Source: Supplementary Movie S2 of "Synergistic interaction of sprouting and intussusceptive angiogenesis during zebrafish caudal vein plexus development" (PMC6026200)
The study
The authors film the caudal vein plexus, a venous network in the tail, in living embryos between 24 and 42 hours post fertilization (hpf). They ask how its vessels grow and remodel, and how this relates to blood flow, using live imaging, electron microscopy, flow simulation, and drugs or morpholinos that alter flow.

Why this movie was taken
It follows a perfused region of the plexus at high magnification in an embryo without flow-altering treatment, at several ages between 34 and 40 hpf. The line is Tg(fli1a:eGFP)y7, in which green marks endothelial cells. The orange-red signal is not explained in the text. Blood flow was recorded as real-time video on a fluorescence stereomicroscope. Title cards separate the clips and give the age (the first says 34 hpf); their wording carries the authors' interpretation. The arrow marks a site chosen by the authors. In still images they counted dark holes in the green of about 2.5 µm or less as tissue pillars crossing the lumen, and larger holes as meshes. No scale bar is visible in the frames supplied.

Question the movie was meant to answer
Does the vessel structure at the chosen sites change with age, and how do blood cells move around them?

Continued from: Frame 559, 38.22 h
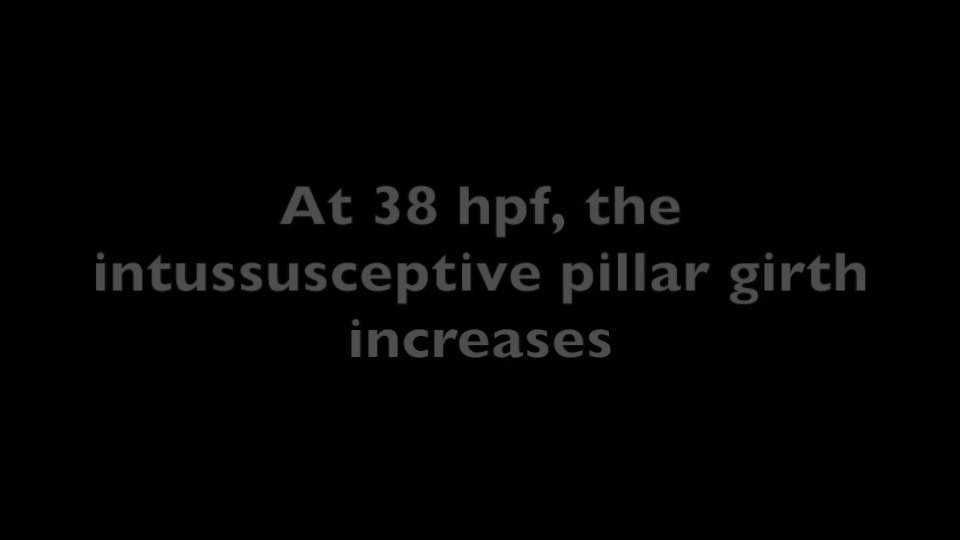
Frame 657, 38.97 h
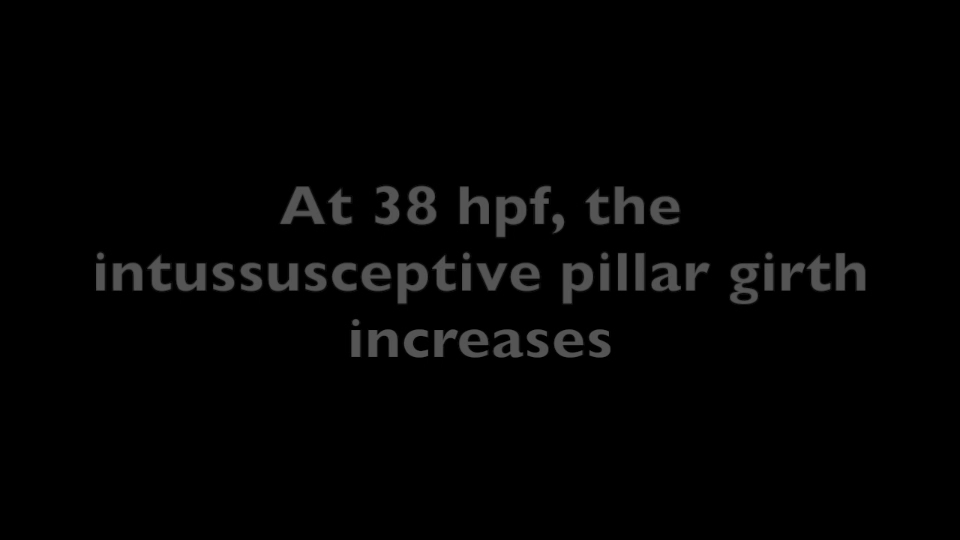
The plexus remains out of view while the 38 hpf card brightens and fades, so neither the endothelium nor the blood flow can be compared with the 36 hpf clip. The embryo's age stays at 38 hpf, and a thicker pillar is still the authors' claim.

The two lanes beside the structure offer a further check. If the pillar has widened while the outer walls have stayed put, each lane should be narrower, with blood cells squeezed closer to single file. If the walls have also moved apart, the lanes could keep their width and the whole vessel would have grown. The cells may also divide unevenly. In other vascular beds, a branch that loses flow tends to shrink or regress, so a persistently favoured lane would hint at which one lasts. A brief clip could show such a bias, but not its outcome.

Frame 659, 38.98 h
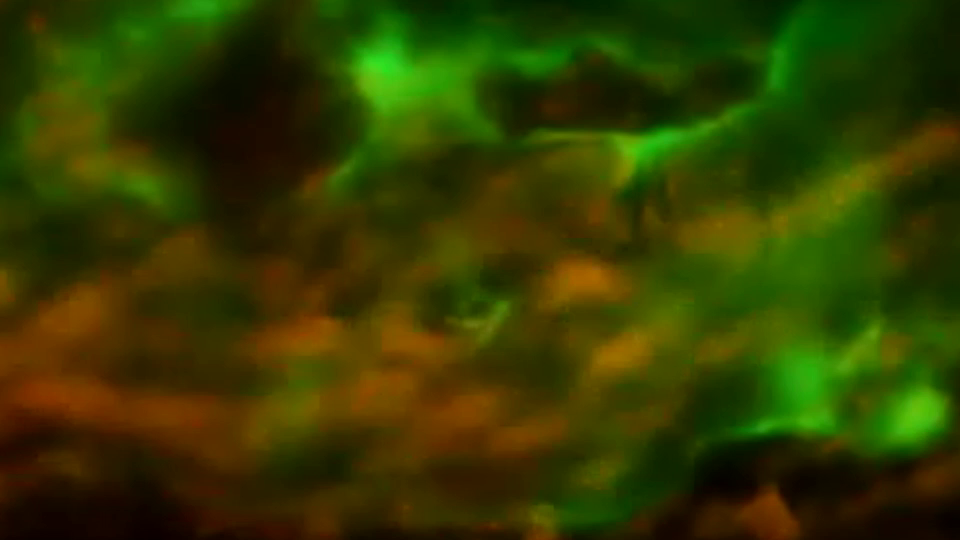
The 38 hpf channel is perfused and still holds a small endothelial structure in mid-lumen, probably the one seen at 36 hpf, although no arrow marks it yet. A hooked fli1a:eGFP edge borders a dark core, with fainter endothelial signal on its other sides, so the border is fuller than the cup seen at 36 hpf and a simple wall fold becomes less likely. Blood-cell patches lie on both sides, as expected of an obstacle between two lanes.

The core is still narrower than a blood-cell patch, about half its width, as at 36 hpf. Any widening is therefore modest, and focus may differ between clips. A larger dark area next to the ring could be cell-free plasma and should not be counted as pillar.

The large mesh and the long gap farther along the same wall help to identify the site. That gap was small and rounded at 34 hpf but already long at 36 hpf, so it may have remodelled, or be a different gap, and it is a weak size reference.

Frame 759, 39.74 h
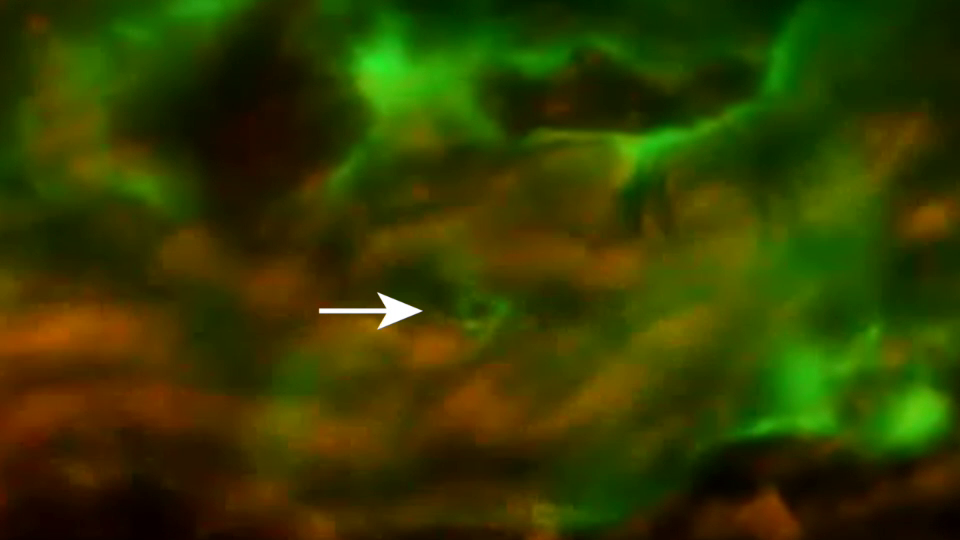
The structure in the 38 hpf channel behaves as fixed endothelial tissue, and its border is now a nearly closed ring. As blood-cell patches change on both sides, the hooked fli1a:eGFP edge stays put and weaker endothelial signal completes the loop around a tiny dark core. The clip replays about nine distinct moments, and in every one the ring is there and the core has some of the lowest blood-cell signal in the area. This favours a pillar crossing the lumen over a wall fold, more strongly than at 36 hpf. A soft endothelial extension toward the large mesh also persists, and may be the pillar's out-of-focus, obliquely running part.

Put in order, the nine moments show cells moving past the ring in the same direction as at 34 hpf, slanting toward the wall with the long gap.

The core measures about a fifth to two-fifths wider than at 36 hpf and is rounder. This clip is also sharper and the 36 hpf edge was incomplete, so growth in girth is possible but not secure. Later tracking in this plexus found that only 1 of 17 small pillars or meshes enlarged by more than half (PMC10706262).

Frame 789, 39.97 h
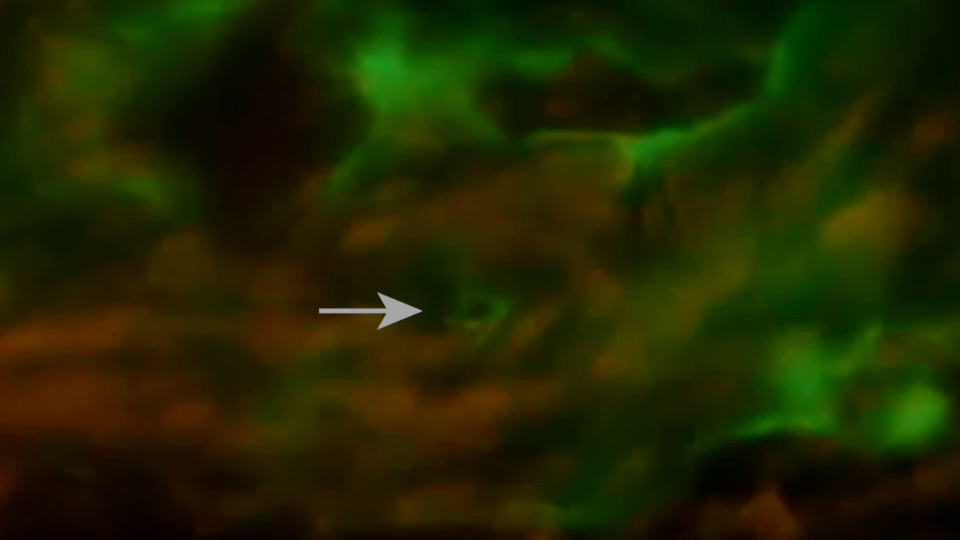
The small endothelial ring at 38 hpf still stands fixed in the perfused channel as the clip fades, with no sign of growth. The blood cells are still cycling through the same nine moments, so this interval adds no new passages, but it does contain one informative path. A compact patch upstream of the ring, in the lane farther from the large mesh, can probably be followed over four successive moments: it passes along that side of the ring, then becomes a slanted streak just beyond it, heading toward the wall with the long gap. This suits a cell skirting an obstacle, although the channel's own course also bends that way. Cells occupy both lanes, and nine moments are too few to show a bias.

A useful contrast comes from the soft endothelial patch in the lane farther from the large mesh. A bright blood-cell patch briefly covers it and then clears, so it is probably wall above or below passing cells, whereas the ring's core is never clearly filled. Wider girth remains unproven.

One rounded patch of the second signal near the large mesh never moves. My blood-cell reading therefore fits only the moving patches; this one could be a lodged cell or stationary tissue.

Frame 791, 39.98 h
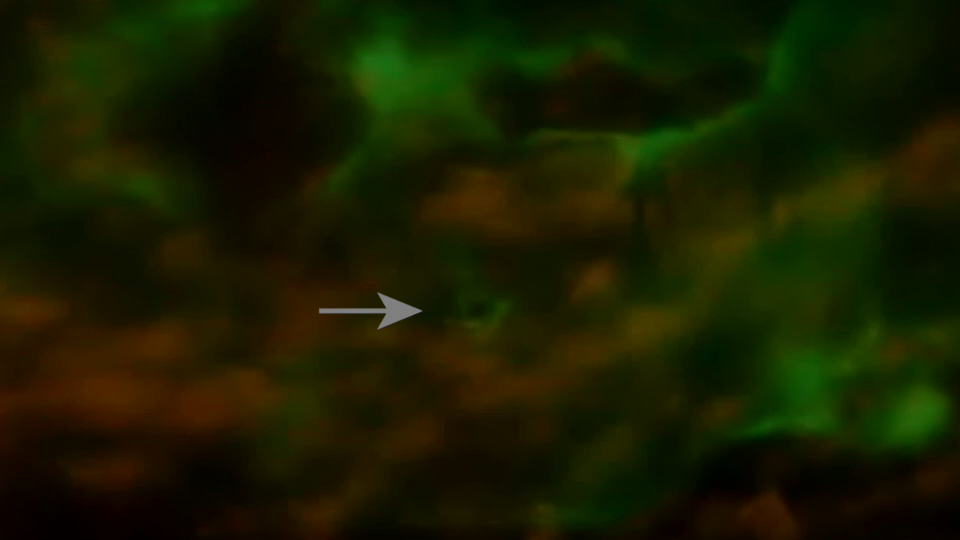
The small endothelial ring stays anchored in the 38 hpf channel, and nothing in its structure changes over this brief step. The fli1a:eGFP edge still cups the tiny dark core at the same spot. Around it, the slanted streak just beyond the ring has gone, a compact blood-cell patch lies farther out on the large-mesh side, and a loose band of patches runs along the opposite side. This arrangement is an exact replay of one seen earlier in the clip, so it confirms that both lanes contain cells and the core does not, but it is not a new passage. I cannot tell whether the compact patch is the same cell that made the streak, and without a time base the speed stays unknown.

Holding position amid passing cells suggests firm attachment, probably to the near and far walls, though these frames do not show those ends. The overall dimming is the clip fading out, not loss of the reporter or of blood cells. An increase in girth is still unproven.

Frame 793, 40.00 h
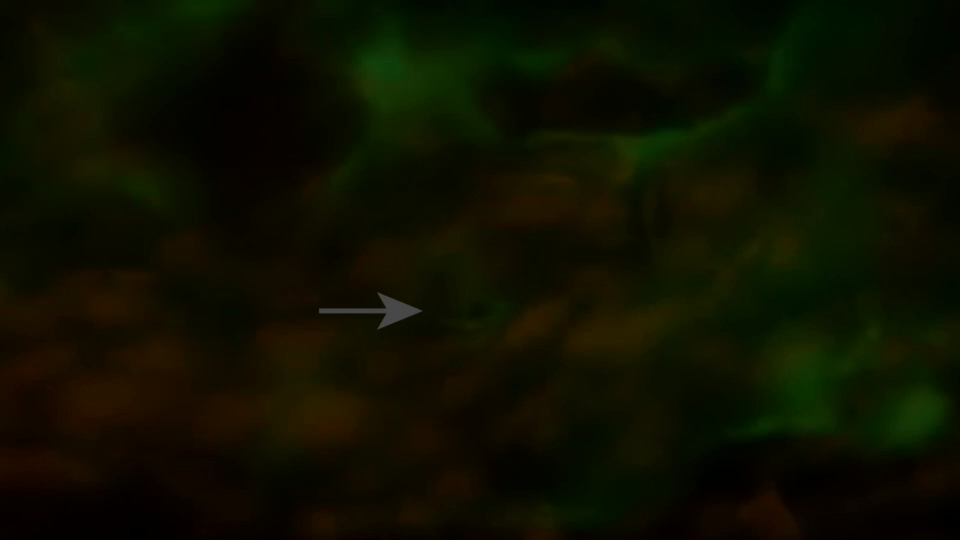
The 38 hpf channel is still perfused around its small endothelial ring, which keeps its place and shows no growth as the clip fades out. The core remains low in blood-cell signal, and a slanted streak again lies just beyond the ring. This too is a replayed moment, but it is a different one of the nine from the earlier slanted streak, so cells did slant at this spot more than once. That suits cells being steered past an obstacle, although it could also follow the channel's own course. No 40 hpf card has appeared, so the embryo should still be taken as 38 hpf.

Across the ages, the site changed from a cell-poor spot without an endothelial rim at 34 hpf, lying beyond the arrow tip, to a cupped spot at 36 hpf and a nearly closed ring at 38 hpf. That fits a pillar becoming better defined, either newly formed or already present and brought into focus, since each clip is sharper than the last. Its formation by intussusception was never filmed. In later time-lapse work, pillars in this plexus arose mainly from joining sprouts and lumen expansion, with some wall folding (PMC10706262). Increased girth is not clearly shown.

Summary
The caudal vein plexus returns blood through endothelium-lined channels while still remodelling. The movie samples one perfused channel at three ages, given by its cards; frame labels are not ages. At 34 hpf (labels 34.76–36.45 h), blood cells streamed across the arrowed site from the large mesh toward the small wall gap, with a regular pulse. A spot beyond the arrow tip stayed poor in cells but had no endothelial rim. At 36 hpf (37.24–38.21 h), a fli1a:eGFP edge cupped a tiny dark spot in mid-lumen. At 38 hpf (38.98–40.00 h), a similar structure had a nearly closed border, and cells occupied both lanes. The 36 and 38 hpf clips replay about seven and nine distinct moments. No 40 hpf clip appeared.

This sequence fits a slender pillar in a working vessel. In intussusception, endothelial walls meet across the lumen, and such pillars can later divide it. Here the walls were not seen meeting, and the channel was not seen splitting. Later time-lapse work traced most pillars in this plexus to joining sprouts and lumen expansion, with some wall folding (PMC10706262).

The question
The movie answers the question partly. The endothelial structure does look different with age: no rim is evident at 34 hpf, a cupped spot is present at 36 hpf (37.24 h), and a fuller ring at 38 hpf (39.74 h). But matching the walls, though only moderately good, places the 36 hpf structure near the cell-poor spot of 34 hpf rather than at the arrow tip, and each clip is sharper than the last. A pillar or fold may therefore already have been present at 34 hpf, out of focus. The core measures about a fifth to two-fifths wider at 38 than at 36 hpf, which is too little to separate from focus. In later tracking only 1 of 17 small pillars or meshes in this plexus enlarged by more than half (PMC10706262).

Blood cells pass on both sides. At 38 hpf the core has some of the lowest blood-cell signal in every distinct moment; at 36 hpf exclusion is less clear. Flow ran the same way along the channel at 34 and 38 hpf, and one patch at 38 hpf probably skirted the ring and slanted away beyond it. Direction at 36 hpf, speed and lane preference remain unknown.

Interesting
First, a cell-poor spot persists through the 34 hpf clip, close to where the structure later appears. It may be a pillar or fold out of focus, or a thin, slow part of the lumen where a pillar later forms. The persistence is well supported, the match to the later site moderately so. Confocal stacks every few minutes from 32 hpf, with labelled blood cells, would separate these.

Second, the endothelial border is strongest on the side toward the outer wall at 36 hpf, and on the outer and downstream sides at 38 hpf, when it is also fuller. Endothelium may be enclosing the core unevenly, perhaps in response to local shear. The asymmetry is fairly clear, but its cause is uncertain because a tilted pillar would look similar. Junction and membrane reporters, electron microscopy of the same site, and brief flow reduction would help.

Third, the gap along the wall beyond the large mesh is small and rounded at 34 hpf but long and irregular at 36 and 38 hpf. Neighbouring meshes may be elongating or merging. In later work, merging and growth of meshes drove remodelling of this plexus (PMC10706262). I have low to moderate confidence, since it may be a different gap or focal plane.

Fourth, one rounded patch of the second signal near the large mesh stays still at 38 hpf while others move. It could be an adherent blood cell, a macrophage or autofluorescent tissue. The immobility is fairly certain, the identity unknown. Erythroid and macrophage reporters, plus an unlabelled control, would distinguish these.

